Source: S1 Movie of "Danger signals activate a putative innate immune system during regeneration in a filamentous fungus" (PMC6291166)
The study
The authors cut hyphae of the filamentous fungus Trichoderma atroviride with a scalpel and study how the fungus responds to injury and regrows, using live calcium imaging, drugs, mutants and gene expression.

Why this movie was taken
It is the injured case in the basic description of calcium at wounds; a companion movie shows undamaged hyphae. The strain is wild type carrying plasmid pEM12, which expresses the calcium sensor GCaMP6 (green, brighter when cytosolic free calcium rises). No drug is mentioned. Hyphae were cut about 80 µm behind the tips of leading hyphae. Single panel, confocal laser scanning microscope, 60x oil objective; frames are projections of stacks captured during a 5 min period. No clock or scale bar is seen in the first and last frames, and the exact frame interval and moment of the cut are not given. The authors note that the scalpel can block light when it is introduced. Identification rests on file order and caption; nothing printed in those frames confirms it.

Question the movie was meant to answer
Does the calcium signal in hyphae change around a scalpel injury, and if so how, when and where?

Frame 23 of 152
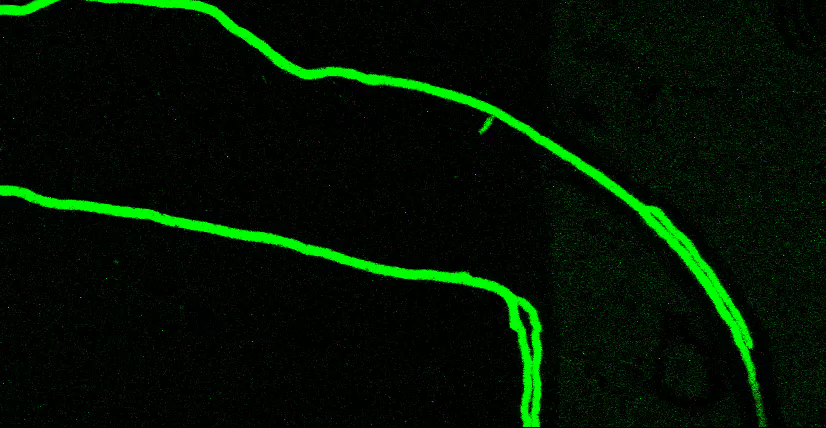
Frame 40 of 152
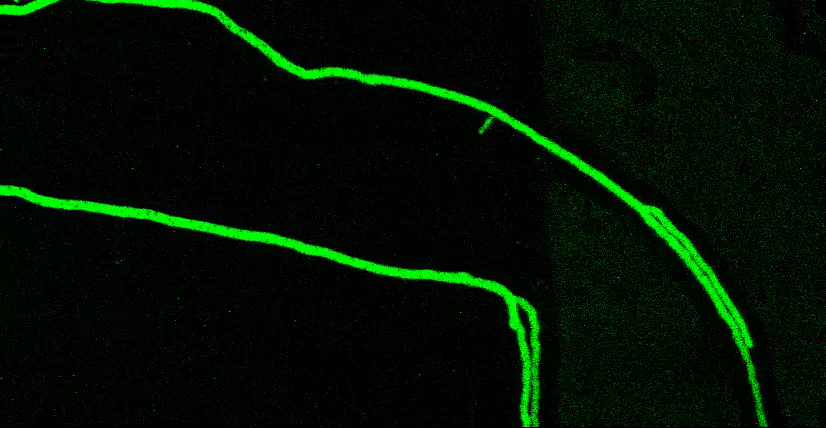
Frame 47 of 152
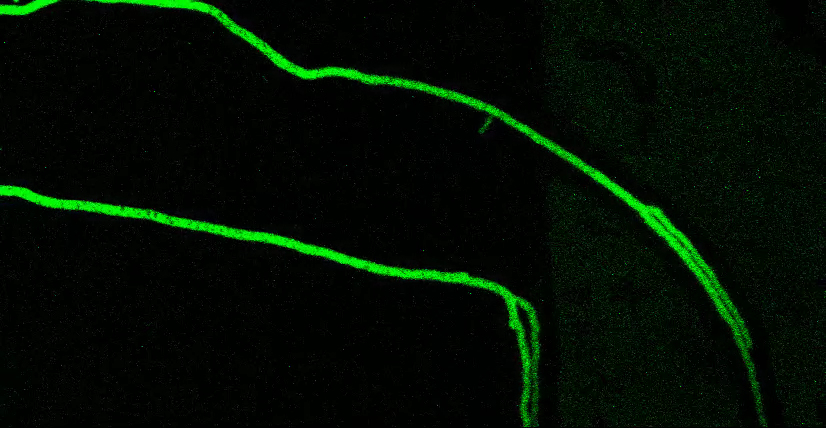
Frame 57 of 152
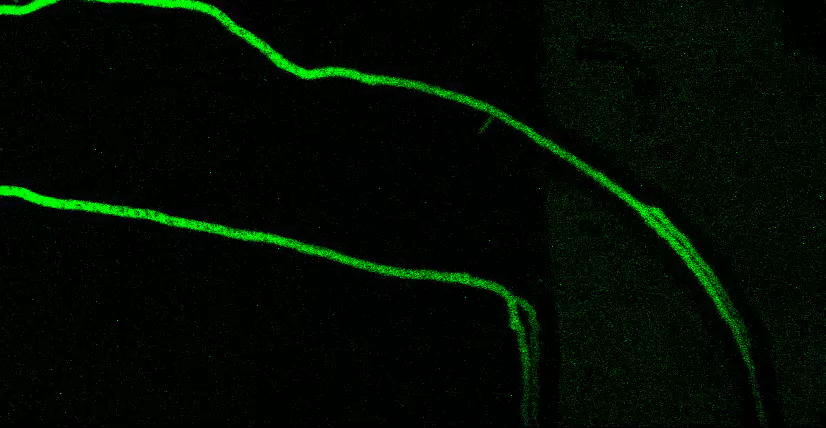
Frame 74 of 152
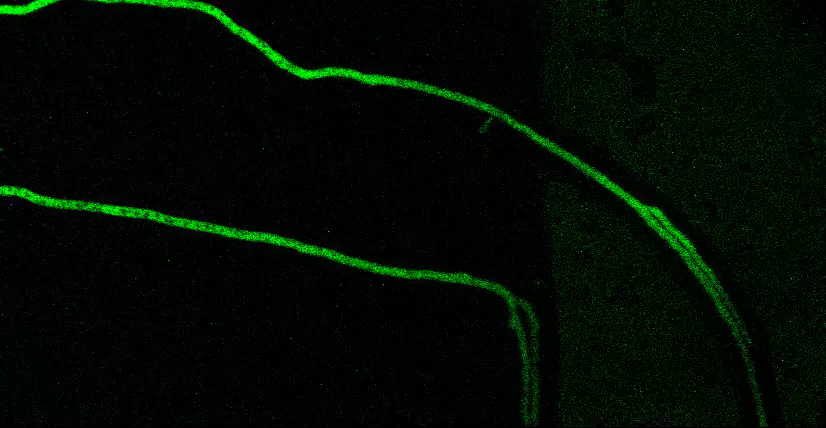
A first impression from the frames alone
The compartment that rises first stays bright longest, then drops below its neighbour across a fixed edge. Seen: this end is still close to saturation after most other stretches have faded. It dims from about frame 122 and by 129-152 is dimmer than the adjoining stretch, with a sharp stationary boundary. The notes record that it had already brightened about five-fold before the blade passed. Inference: one history could link these facts. The compartment may be nearest an off-field wound, be overloaded with calcium, be isolated by a plugged septum, and finally lose its sensor by dying or leaking. Late calcium clearance, or the end slipping out of focus, are alternatives. If it is dying, the final fall is loss of cells rather than recovery.

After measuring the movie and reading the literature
One cell's calcium glow falls before its neighbour's
After a fungal thread was cut, the calcium glow in one stretch of one thread faded sooner and further than in the next stretch, with a sharp fixed line between them, and two brief later flickers suggest, without proving, that the faded stretch was still alive.

What cannot be tested comes first: there is no septum stain, death dye or calcium-insensitive marker, the colony-side end is off-field, and the only other movie is one uncut tip. A test that could have shown the barrier before the cut came out weak: its place carries the strongest calcium step in 2 of 17 pre-cut frames, about what chance could give.

What is seen is one edge in one of two hyphae. Across it the signal was equal in frames 100-117 (inside/outside 1.02-1.06), diverged from about frame 119-122, and stayed near half (0.48-0.52) from frame 133 to the end. The edge held within about 3 pixels over frames 128-145. Global dimming affects both sides, the hypha does not broaden, and both flanks are inside the image. The step had already appeared near the same place, with the opposite sign, around frame 50, which a static difference in focus or sensor would not give. A weaker recurring step lies on the lower hypha near x 320, so the edge is the strongest of two, not unique.

The first reader's history needs trimming. The far left end did rise first, 8-10 fold before the blade is seen, but it stayed brightest only until about frame 101-107. The part touching the edge was brighter than its neighbour only around frames 46-60. Left end and edge-side part also fell about ten frames apart, so they may not be one compartment.

Death is possible but not favoured. After the drop, the edge-side stretch brightened twice, at frames 138-139 and 149-150, and both rises ended at the edge. Rises above 1.2 fold occur in 3 of 88 window-frames inside and 3 of 726 elsewhere. The signal also ends above its starting level. Against this, the rises last two frames, the far left end hardly joins, the inside signal is noisier, and a lower-hypha rise reaches 1.27. I put a living compartment at about 60% and a leaking one at about 20%. Whether a septum was plugged, before or after the cut, is left open.

In the text and figures examined the paper gives a declining spike per hypha, not a comparison along a hypha. Cut A. nidulans already shows fading followed by local, short signals, and slowing at septa. What remains new is small: one edge with different recovery on its two sides.

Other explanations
1. Dying or leaking compartment that loses its sensor (about 20%). For: rose first, left end bright long, fell to half its neighbour in about 15 frames, left end silent afterwards. Against: the two rises, end level above baseline. Partial leak cannot be excluded.
2. Septum newly plugged after an off-field wound (compatible with either reading above; about 35% that plugging occurred). For: the strongest edge evidence is all after the cut, and the early rise enters from the field edge. Against: nothing decisive; the pre-cut test neither shows nor rules out an older barrier.
3. Focus, tilt or clipping at the image top (under 5%). Against: both flanks wholly in frame, no broadening, sign reversal.
4. Bleaching, gain drift or file artefact (under 2%). Dimming is real but affects both sides; the ratio halves regardless.

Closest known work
Nearest: PMC9991499 (opened), A. nidulans with R-GECO, cut with a blade. Same: immediate calcium rise near the cut, fading by about 120 s, later short-lived signals in limited stretches (<50 um), signals slowed at septa. Differs: other species, wide field; septal slowing shown with point laser; the passages read do not describe one stretch falling below its neighbour at a fixed edge. That detail is what is left as new.
PMC7617832 (opened): GCaMP in A. fumigatus, varied responses to high calcium; no wound in the passages read.
PMC12069525 (opened): laser wounding in T. reesei, incomplete septal sealing, leakage correlated with death; no calcium imaging in the passages read.
PMC5519613, PMC6972715, PMC5745230 (abstracts only): Woronin-body plugging and heterogeneity between hyphae.

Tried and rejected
Defocus by width: no broadening. Global dimming: cannot make the ratio halve. Uniqueness of the edge: true of raw late profiles, but texture-normalised profiles show a weaker recurring step on the lower hypha, so an earlier draft's 'no step half as large' was too strong. Pre-existing barrier: an earlier draft relied on frame 6; over all frames it is 2 of 17 and no longer claimed. Sensor loss by end level: not decisive because optics may change. A first S2 trace gave a false step and was discarded. No seconds assigned: S1 has no clock.

